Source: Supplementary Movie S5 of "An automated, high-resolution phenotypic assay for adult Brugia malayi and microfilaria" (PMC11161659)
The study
The authors wrote a MATLAB program, BrugiaTracker, to measure movement and body shape of the parasitic nematode Brugia malayi in video, both adult worms (with and without anthelmintic drugs) and microfilariae (mf).

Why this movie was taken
It is one of five example outputs (S1 to S5) of mf tracking. A single mf, released from an infected Aedes aegypti mosquito onto a glass slide coated with agarose gel, is filmed under control conditions, with no drug. There is one panel and no fluorescent marker; the coloured lines are drawn by the software. The outline (called green in the paper, cyan-looking here) is the detected worm boundary, the yellow line is the midline skeleton, built from 74 key points, the blue circle is the head and the red circle is the tail. A frame number (1 to 451) is printed at top left. Frame interval and scale are not given for the mf movies.

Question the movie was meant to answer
How do the body shape and position of a microfilaria change over time, and how well do the drawn boundary, midline and head and tail marks follow the worm?

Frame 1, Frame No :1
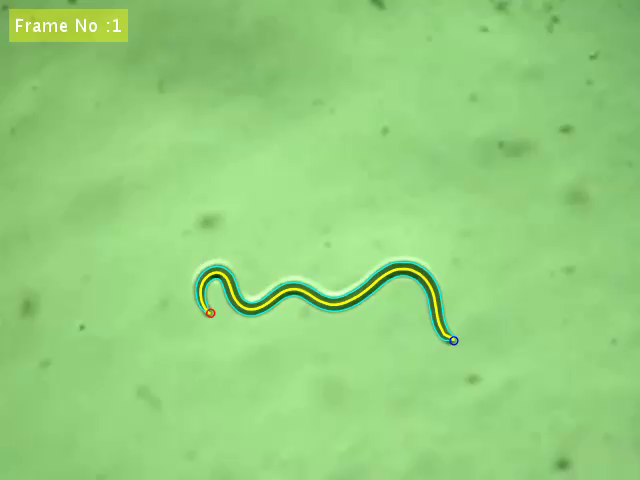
The animal is a single Brugia malayi microfilaria, the first-stage larva that circulates in mammalian blood until a mosquito takes it up. It moves with longitudinal body-wall muscle pulling against a pressurised fluid core and an elastic cuticle; nematodes have no circular body-wall muscle. In better-studied nematodes such as Ascaris and C. elegans, cholinergic motor neurons contract one side while GABAergic neurons relax the other, and alternating bends travelling along the body push against the surroundings. Microfilariae probably use a similar circuit. With no drug present, the recording probes baseline motility: how bends form and travel, and whether they carry the larva across the agarose.

At this moment the muscle is holding the body in a series of alternating bends, with three crests separated by two troughs, so opposite sides must be shortened at successive positions along the body. Bending is uneven: the tail is curled into a tight hook, the region behind the head makes a broad, deep arch, and the mid-body is only gently curved. The head tip turns slightly against that arch. The boundary and midline follow the body closely, and both ends are marked. A single posture cannot show which way the waves travel, or whether the larva is advancing.

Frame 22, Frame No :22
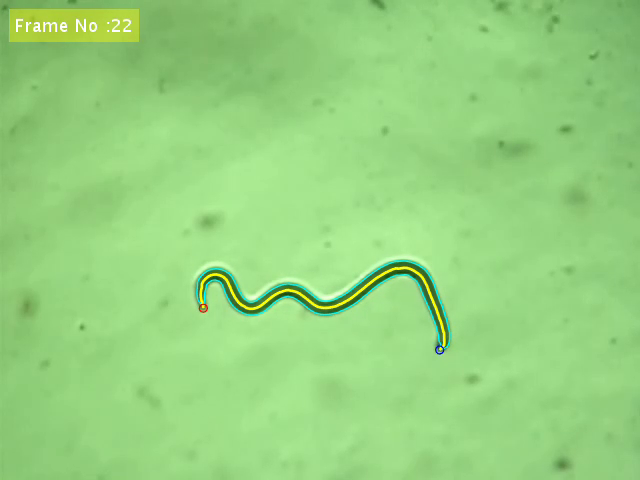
The microfilaria reverses the bend just behind its head while most of the body holds its posture. The head tip, which had turned out against the large arch, straightens and then flexes inward, the same way as the arch. This probably means the muscle that was shortened on one side relaxes as the opposite side contracts. The swing is slow at first and speeds up after about frame 15. The arch's crest stays in place but tightens, and the stretch between it and the head straightens.

The mid-body crest and trough shift slightly tailward and the trough deepens, the first sign that bends are travelling from head to tail. In other nematodes such waves drive forward crawling. The tail hook opens only late.

Net progress is not established: the slightly extended head and drawn-up tail tip could reflect a small forward slip or just local reshaping. The tracking follows the reversal, although the midline ends just short of the head mark at the flexed tip.

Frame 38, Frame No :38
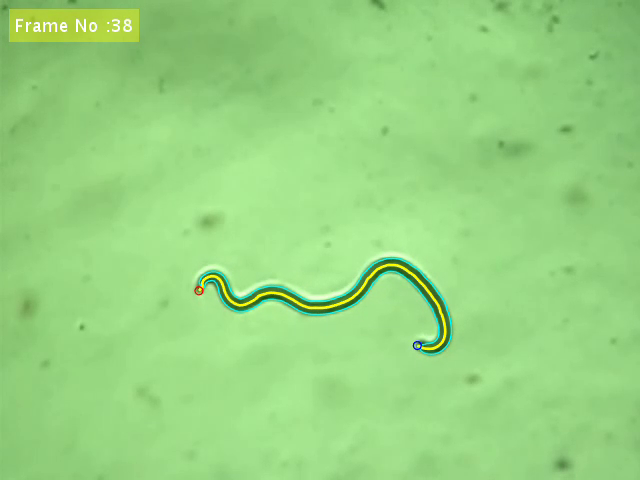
The microfilaria's bends are now clearly running from head to tail: the arch's crest, the mid-body crest and both troughs all move tailward, with the middle trough broadening. At the rear, the crest of the hook barely moves while the tail tip withdraws steadily along the path it already occupied, so the hook shrinks. That supports a forward slip of the body along its own track, probably thrust from these waves. Because the bends also move backward over the agarose, some of the push is likely lost to slippage.

The head meanwhile curls from a slight flex into a hook that points back under the body, mostly before frame 30 and more slowly afterwards. This hook bends the same way as the arch, so muscle on one side probably dominates the front of the worm instead of alternating. The curl turns the head back, so slipping forward does not yet carry the larva clearly away. The tracking follows both ends.

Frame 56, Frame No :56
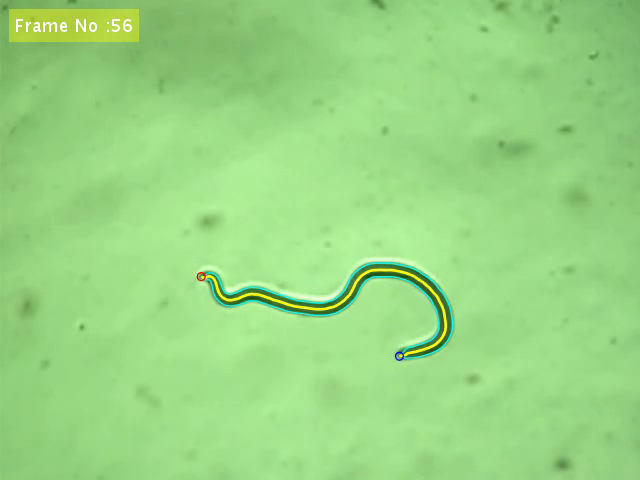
The microfilaria is now driving forward around its own front bend. The curled head opens, mostly after about frame 44, then extends back beneath the body. The outer side of the bend hardly moves, while the tail tip withdraws along its old path until the hook is almost gone. The tail withdraws by a little over one body width and the head gains nearly two, part of that from uncurling, which strengthens the case for a true slip along the track.

The head hook and arch have merged into one broad C, so one side probably remains shortened along the front of the worm. The tip's opening suggests that contraction there is easing while the bend persists behind it. The arch's crest and the rear bends still travel tailward, but the middle trough nearly holds its place, perhaps giving thrust with less slippage. Behind it the body flattens, so bending is now concentrated toward the head. Because the head faces tailward, this advance is so far a turn. The tracking follows both ends.

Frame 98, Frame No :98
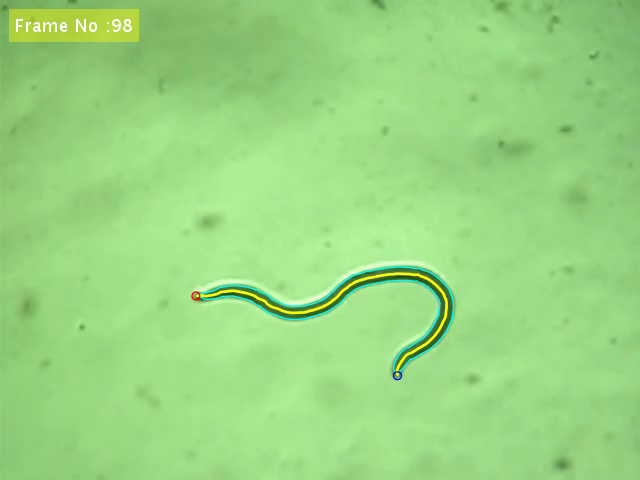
The microfilaria keeps slipping forward at first, then stalls as its oldest bend leaves the tail and a new flex forms at the head. Until about frame 75 the tail tip withdraws about one more body width along its path while the outer front bend stays put, and the head gains about half a width by frame 65. From about frame 84 the bends almost stop moving along the body, so the thrust that carried the larva has probably run out.

The head tip curls back inward until about frame 77, so the opening noted earlier was brief. It then swings outward quickly, passes through straight near frame 85 and ends flexed against the front arch. Muscle on the previously lengthened side has probably contracted as the other side relaxed, ending the one-sided bias at the tip, though the C-bend persists behind it.

Farther back, the middle trough moves tailward again and the arch's rear shoulder unbends. The rear trough runs into the tail, whose hook opens mostly after frame 84. The tail swings outward by uncurling, which need not mean backward crawling. The tracking still follows both ends.

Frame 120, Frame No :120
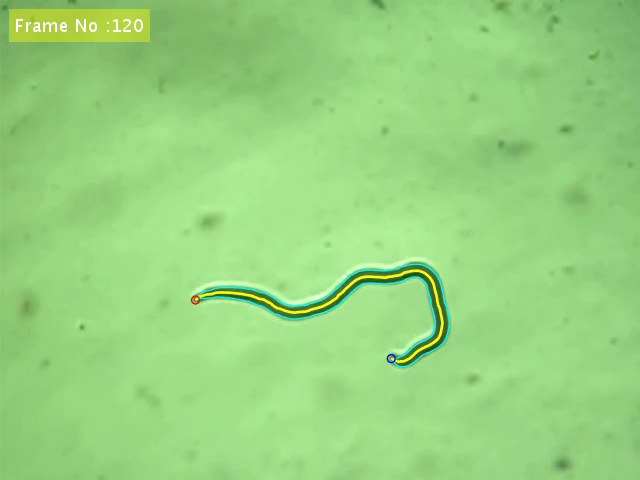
The microfilaria replaces its broad front C with shorter, sharper bends, while its head reverses again. The outward flex at the tip straightens by about frame 108, then the tip curls inward, so muscle on the arch's inner side has probably regained control there. A shallow remnant of the outward bend now lies just behind the tip, consistent with a weak head-to-tail wave.

The C itself breaks into two corners joined by a nearly straight stretch. Its crown flattens by about frame 109, then dips between the forward corner and the rear shoulder. This dip arises within the arch rather than arriving from the head, so bends may not all start at the tip. From about frame 114 the dip and the forward corner also shift toward the head, by roughly half a body width, the first pause in the head-to-tail drift. The dip could reflect local muscle activity, perhaps stretch-sensitive, or passive buckling under compression.

The middle trough barely moves and the tail crest flattens. The tail tip shifts sideways without withdrawing, and the head gain is only curling, so no clear advance occurs. The outline follows the new corners.

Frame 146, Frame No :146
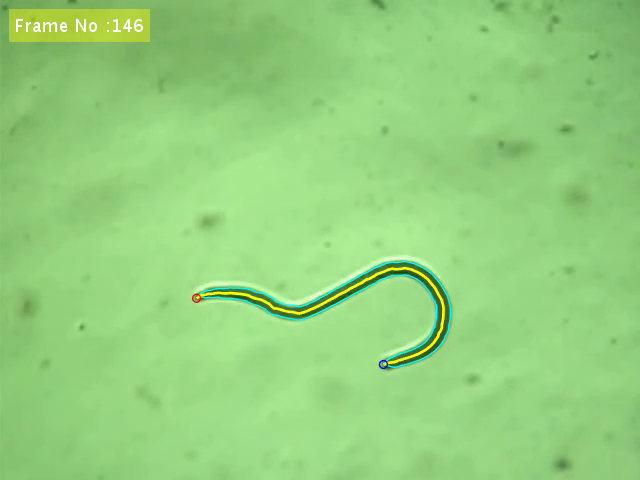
The microfilaria abandons its short bends and rebuilds one broad front C, so the angular posture was temporary. The dip in the crown shallows and is gone by about frame 133, leaving a long, nearly straight stretch between the crest and the middle trough. The two corners then round together. The dip fades largely where it formed, which fits brief local muscle activity or a released buckle better than a travelling bend. The outward bend behind the tip also fades quickly, weakening my earlier reading of it as a head-to-tail wave.

The head curls inward until about frames 129–133, then uncurls steadily until it is almost straight. It did much the same before frame 56, so muscle on the inner side probably contracts and relaxes repeatedly at the tip while the C behind stays shortened on that side.

The front crest drifts tailward, but the middle trough tightens in place and the tail barely moves. The head's final extension therefore reflects uncurling and reshaping, with no clear forward slip. The tracking follows both ends.

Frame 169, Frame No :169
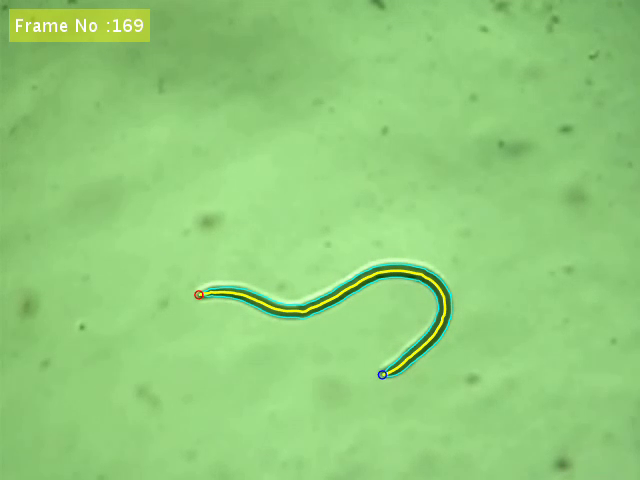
The microfilaria flexes its head outward again, then cancels the flex, while the front C persists. The tip swings outward rapidly, by frame 150, and stays flexed until about frame 157. It then straightens more slowly and ends turned slightly inward. Muscle on the outer side probably contracts briefly before inner-side tone returns.

No distinct outward bend enters the C. Instead, the stretch behind the head loses its inward curve and becomes nearly straight, so the flex may spread back weakly, only partly opposing the inner-side contraction. As after frame 98, the head reverses without turning over the bend behind it. In C. elegans, head muscles have partly separate motor control; something similar is possible here.

Farther back, the C's rear shoulder and the tail crest shift tailward while the middle trough broadens, so slow head-to-tail waves continue. The head's displacement is mainly sideways, the outer front bend stays nearly fixed and the tail tip shifts only slightly, so there is still no clear advance. The tracking follows even the quick head flex.

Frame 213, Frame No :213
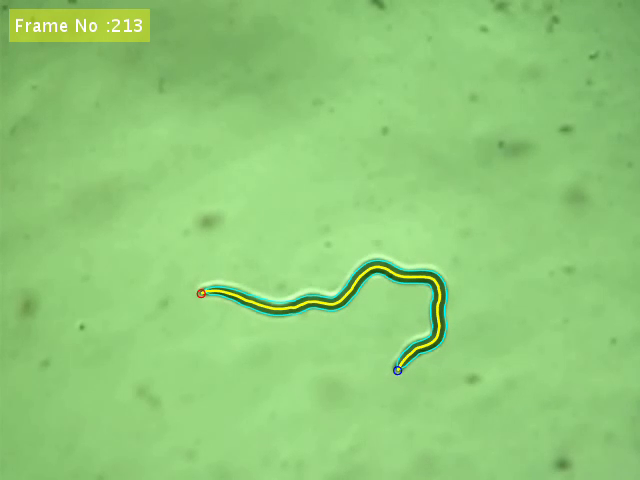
The microfilaria folds again into short, sharp bends, and this time they reach the mid-body and drift toward the head. Until about frame 184 it changes slowly: the head turns slightly inward, the C's rear shoulder unbends and its crest shifts headward, so bending gathers in the front curve. The C then breaks into two corners by frame 198 as the head swings outward, leaving a distinct opposing bend just behind the tip.

A small hump splits the middle trough by frame 206, before the crown dips by about frame 209. This order is not simply head to tail, and between about frames 202 and 213 the crest behind the crown and the trough behind that crest shift headward by about one body width. The head meanwhile draws back by a little over one width while the tail tip barely moves. In C. elegans, bends passing from posterior to anterior drive backward crawling (PMC5780044), so this may be a weak reversal in which the front is pulled back into the folds.

The return of short bends after the frame 120 episode favours a recurring motor state. The tracked midline is about 3% shorter than at frame 184, which fits some contraction on both sides, so buckling under that compression remains possible, though tracking error at the tips could contribute. The larva compacts rather than advances.

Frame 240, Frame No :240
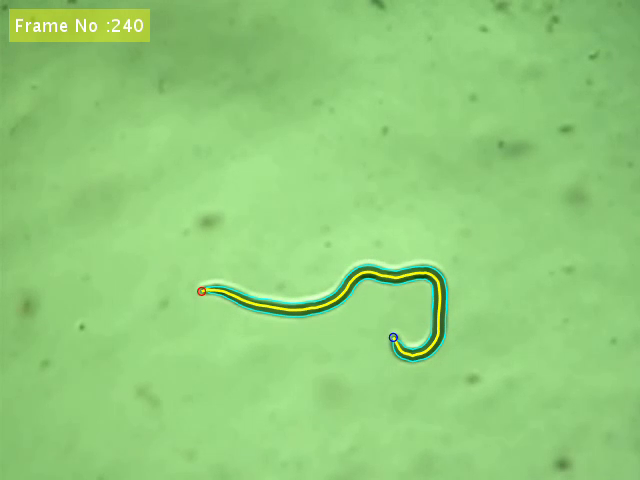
The microfilaria reverses its head from outward to inward and, from about frame 222, runs its bends tailward again while clearing most of the short ones. The tip swings fastest between about frames 217 and 227, erasing the opposing bend behind it and forming a hook that points back under the body. It tightens until about frame 235, then begins to open slightly. Inner-side muscle has probably regained control of the tip, as in earlier cycles.

The hump in the middle trough drifts tailward by about a body width as it flattens, by about frame 231, and the troughs on either side shift the same way by somewhat less. The dent between the two front corners straightens by about frame 235. The crown dip deepens as the corner ahead of it rises, and from about frame 227 the dip and the crest behind it also move tailward by about one width. The bends that arose within the body thus move together as part of a head-to-tail drift, which favours active muscle over passive buckling alone.

The tail tip barely moves, so the head's displacement is mostly curling, with some body length released from the folds. The tracking follows the reversal, though at frame 222 it may briefly clip the fast-moving tip.

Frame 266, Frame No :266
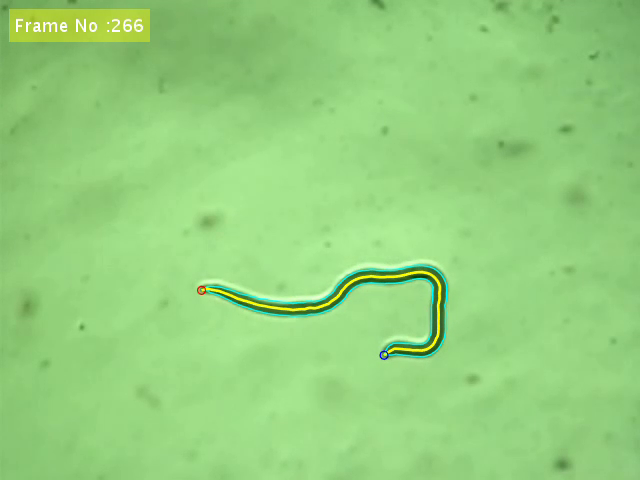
The microfilaria continues its head-to-tail drift until about frame 258, then reverses it, while the head turns from an inward hook to an outward flex. The tip uncurls steadily, passes through straight between about frames 249 and 253, bends outward by frame 257, and has begun to ease back by frame 266. As in earlier cycles, outer-side muscle probably contracts at the tip while the inner side stays shortened in the C behind it.

During the tailward phase the crown dip moves back by about one body width and nearly flattens, and the shoulder behind it moves the same way, so the dip fades while travelling. The front bend rounds into one smooth arch by about frames 253–257. From about frame 260 the dip, shoulder and middle trough all shift back toward the head by half to one width, the dip faintly returns, and the arch squares into two corners joined by a straight stretch. The direction of the wave and the form of the front thus change together within a few frames.

The tail tip stays put, so the larva does not advance. The tracking follows both ends.

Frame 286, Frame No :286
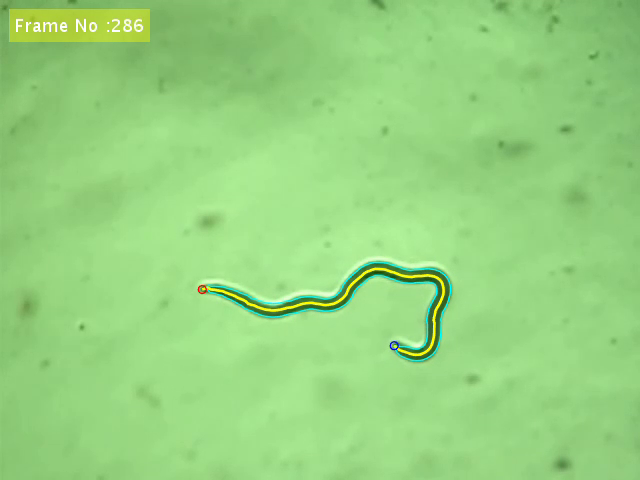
The microfilaria folds into short, sharp bends for a third time, now at several places almost together, as its bends keep shifting toward the head. Between about frames 269 and 276, the crown dip deepens, a hump splits the middle trough and a dent forms between the two front corners. From frame 266 to 276 the dip and the crest behind it also move headward by nearly one body width, after which all the bends largely hold their positions.

The folding is too synchronous for one wave travelling from the head, and it repeats much of the frame 213 pattern, including the headward shift, strengthening the case for a recurring motor state. Local muscle regions might be activated together, or contraction on both sides could shorten the body and buckle it; the outline alone cannot separate these.

The head meanwhile reverses more gradually. Its outward flex straightens by about frame 273, then the tip curls inward through frame 286, as inner-side muscle probably regains control. The head draws back toward the front bend by about one body width while the tail tip stays nearly fixed, so the larva compacts without advancing. The tracking follows the folds and both ends.

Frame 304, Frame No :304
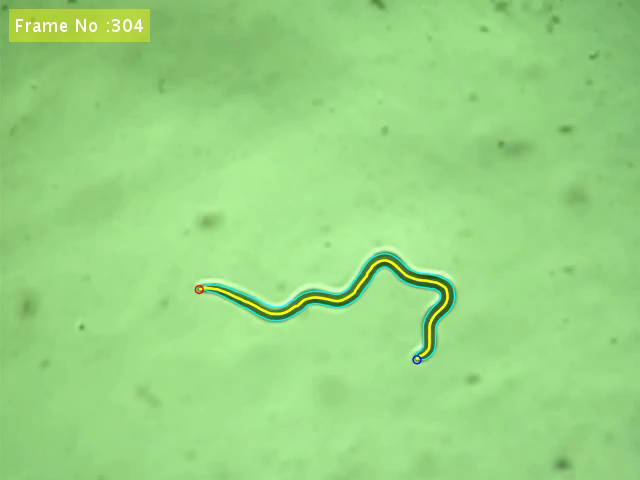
The microfilaria deepens its short bends rather than clearing them, and the headward drift resumes along the whole body. The mid-body crest sharpens, and it, both troughs and the hump between them move headward by about half to one body width. In C. elegans, bends passing from posterior to anterior drive backward crawling (PMC5780044), so this may be a weak reversal, although length taken up by the deepening bends could contribute.

The front takes part too. The head draws back by more than two body widths, to about where the hook's outer curve had been, and the hook shrinks as its bend runs toward the tip. Behind it, the opposing bend below the front corner deepens and also comes to lie nearer the head. Inner-side contraction at the tip is therefore probably easing, with body length withdrawn into the folds behind.

The coordinated headward drift favors active muscle over passive buckling alone. The tail tip stays put and then extends only about a quarter of a width rearward, so the larva mainly compacts, and backward travel of the whole body is not established. The tracking follows both ends.

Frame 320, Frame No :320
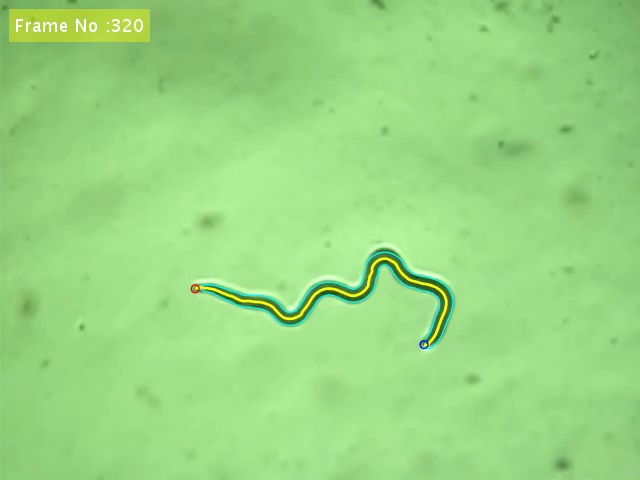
The microfilaria keeps running bends toward the head along its whole length, now with a new one forming near the tail. The rear trough, the hump and the trough ahead of it move headward by about one to one and a half body widths as the hump rises, and from about frame 312 a shallow shoulder appears behind them. A bend starting at the rear is expected of a tail-to-head wave, so this strengthens the case for a weak reversal. The mid-body crest stays put over the agarose while its rear flank steepens, but the front of the body is drawn back through it, so relative to the body this bend moves headward too.

At the front, the tip hook opens, and the opposing bend behind it shifts toward the tip and flattens by frame 320, leaving one smooth inward curve. These bends have probably run out at the head rather than simply relaxing in place.

The head draws back about one and a half body widths, but the tail extends only about a quarter as far. The larva is mostly taking up length in its folds, with at most a slight backward slip of the rear. The tracking follows both ends.

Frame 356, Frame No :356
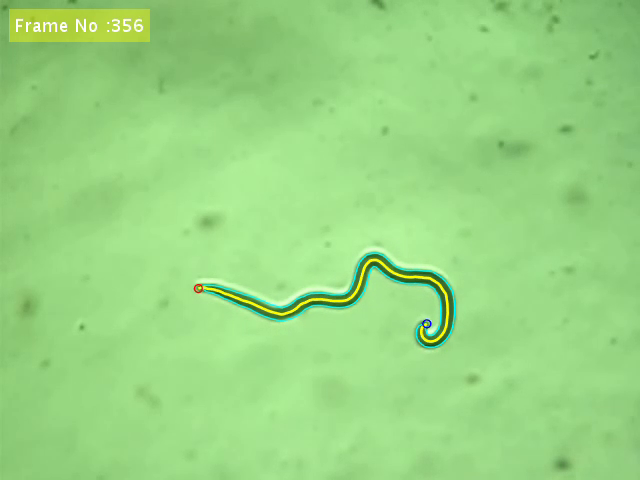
The microfilaria ends its headward wave and returns to running bends from head to tail. The headward drift stops by about frame 325 and has turned by frame 330. The mid-body crest, both troughs and the hump between them then move steadily tailward by about one body width. The hump sinks and the shoulder near the tail is gone by about frame 338, so the earlier reversal, if it was one, was brief.

The tip meanwhile curls into a tight inward hook, mostly by frame 344, while the front bend rounds into a smooth C. Inner-side muscle has probably contracted again along the whole front. More of the body now lies beyond the front bend, so length stored in the folds has probably been fed forward. The tail tip withdraws only about a quarter body width, mostly after frame 344, suggesting a slight forward slip at most.

From about frames 322 to 339 the outline and midline misfit the curling tip, so its exact shape then is uncertain; tracking of the tip recovers by frame 340.

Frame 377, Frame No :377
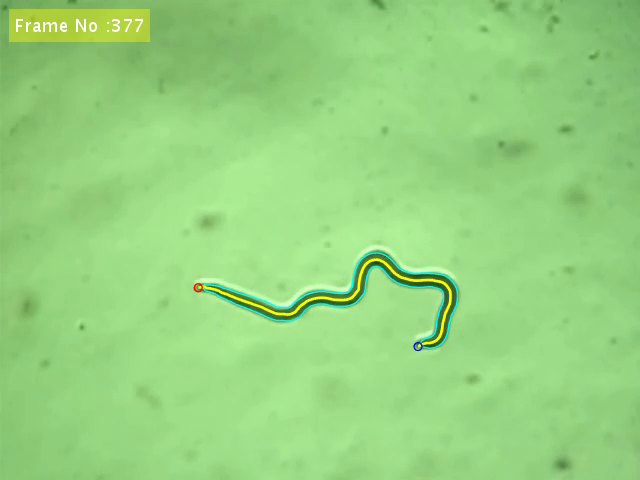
The microfilaria lets its tailward drift run until about frame 363, then reverses it as its head uncurls and its short bends tighten. The tip holds its inward hook until about frame 363, then swings steadily outward and ends pointing tailward, still curved inward overall. Inner-side contraction at the tip is probably easing, as in earlier cycles. As the hook opens, the smooth front C squares into two corners joined by a straighter stretch, which dents faintly by frame 377.

Farther back, the bends first slide slightly tailward and the hump between the troughs flattens by about frame 363. From about frame 366 the hump rises again, the dip behind the front shoulder deepens slightly, and the dip, crest, hump and both troughs all shift headward by about half to one body width. Folding and headward drift thus start together again, as at frame 266. This may be another short-bend episode, though a true reversal of the whole body is not established.

The tail tip stays put, so the head's displacement is mainly uncurling, not travel. Tracking follows both ends, but at frame 363 the boundary briefly cuts across the mid-body crest, a software error rather than a body change.

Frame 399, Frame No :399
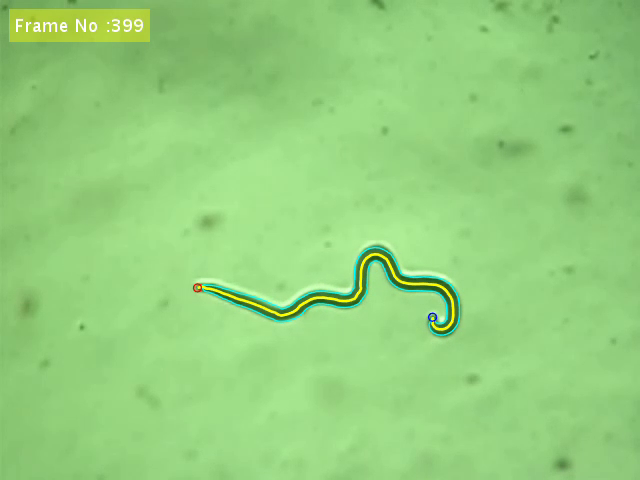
The microfilaria keeps drifting its bends headward until about frame 388, then turns them tailward as its head curls inward. The front corners and the faint dent between them round into a smooth C by about frame 388. The tip then bends into a tight hook, mostly after that. Inner-side muscle has probably contracted again along the front, starting another curl-uncurl cycle.

Behind the C, the hump rises and, with the rear trough, moves headward by about half a body width, a faint shoulder appears near the tail, and all then return tailward as the hump flattens. The mid-body crest keeps its place over the agarose, growing taller and narrower as the dip ahead of it deepens. Because the front is drawn back at the same time, the crest and dip also move headward relative to the body, so the whole pattern shifts together at first. On the way back the rear bends lead, while the crest and dip lag and stay sharp, which may reflect partly separate control of the two regions.

The head draws back by about one width before it hooks, probably as the sharper crest takes up body length. The tail tip stays put, so the larva compacts without travelling. The tracking follows both ends.

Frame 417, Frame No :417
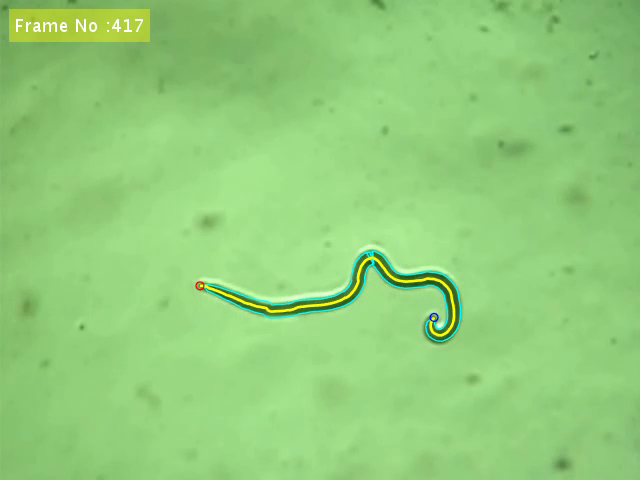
The microfilaria returns to running bends from head to tail, and its short rear bends merge into one long curve. The hump between the two troughs flattens gradually and is gone by frame 417, leaving one broad trough. The rear trough's bend shifts tailward by up to about one body width, while the mid-body crest and the dip ahead of it follow by less than half. The crest sinks by about a quarter width, but its apex stays as sharply bent as before, so contraction there is probably maintained while the bends behind it relax. This ends the short-bend pattern at the rear without a full compaction.

At the front, the tip hook tightens, mostly by about frame 411, and extends farther beneath the front bend. Inner-side muscle probably stays contracted there, while length released by the opening folds feeds forward. The outer front bend barely moves and the tail tip withdraws only about a quarter body width, so any forward slip is slight.

Tracking follows both ends, but at frames 411, 412 and 417 the boundary again cuts across the mid-body crest, a software error.

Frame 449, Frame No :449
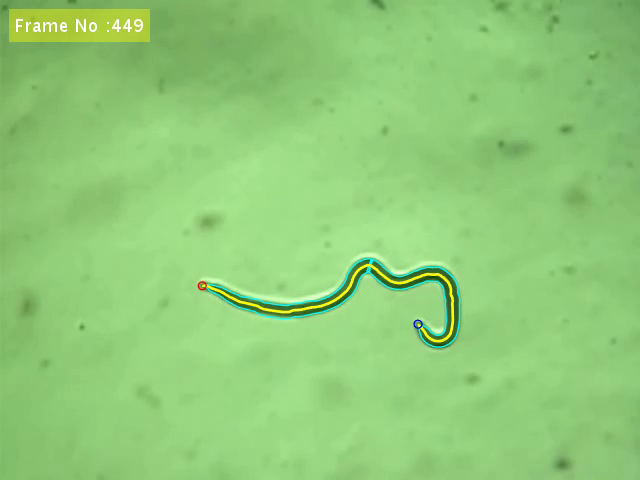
The microfilaria runs one more head curl cycle while its bends move tailward and its rear half relaxes into a single smooth curve. The tip hook opens quickly, pointing tailward by about frame 428, then slowly curls inward again from about frame 438. Inner-side muscle at the tip probably eases and re-contracts, while the bend behind it persists and squares into two corners.

As the hook opens, the mid-body crest holds its height, a faint hump returns in the broad trough, and the front bends slip slightly headward. The short-bend pattern therefore flickers again without spreading. From about frame 430 the drift turns tailward: the crest sinks by about two thirds of a body width, its rear flank slackens, and the crest and the dip ahead of it move tailward by about half a width. By frame 449 the hump is gone. The trough's low point ends slightly nearer the head, but this probably reflects rounding of the whole curve rather than a headward wave.

The front bend extends by about half a body width and the tail withdraws even less, so any forward slip is slight. Without drug, the larva stays active but travels little. Both ends are followed, though from frame 435 the boundary repeatedly cuts across the crest.

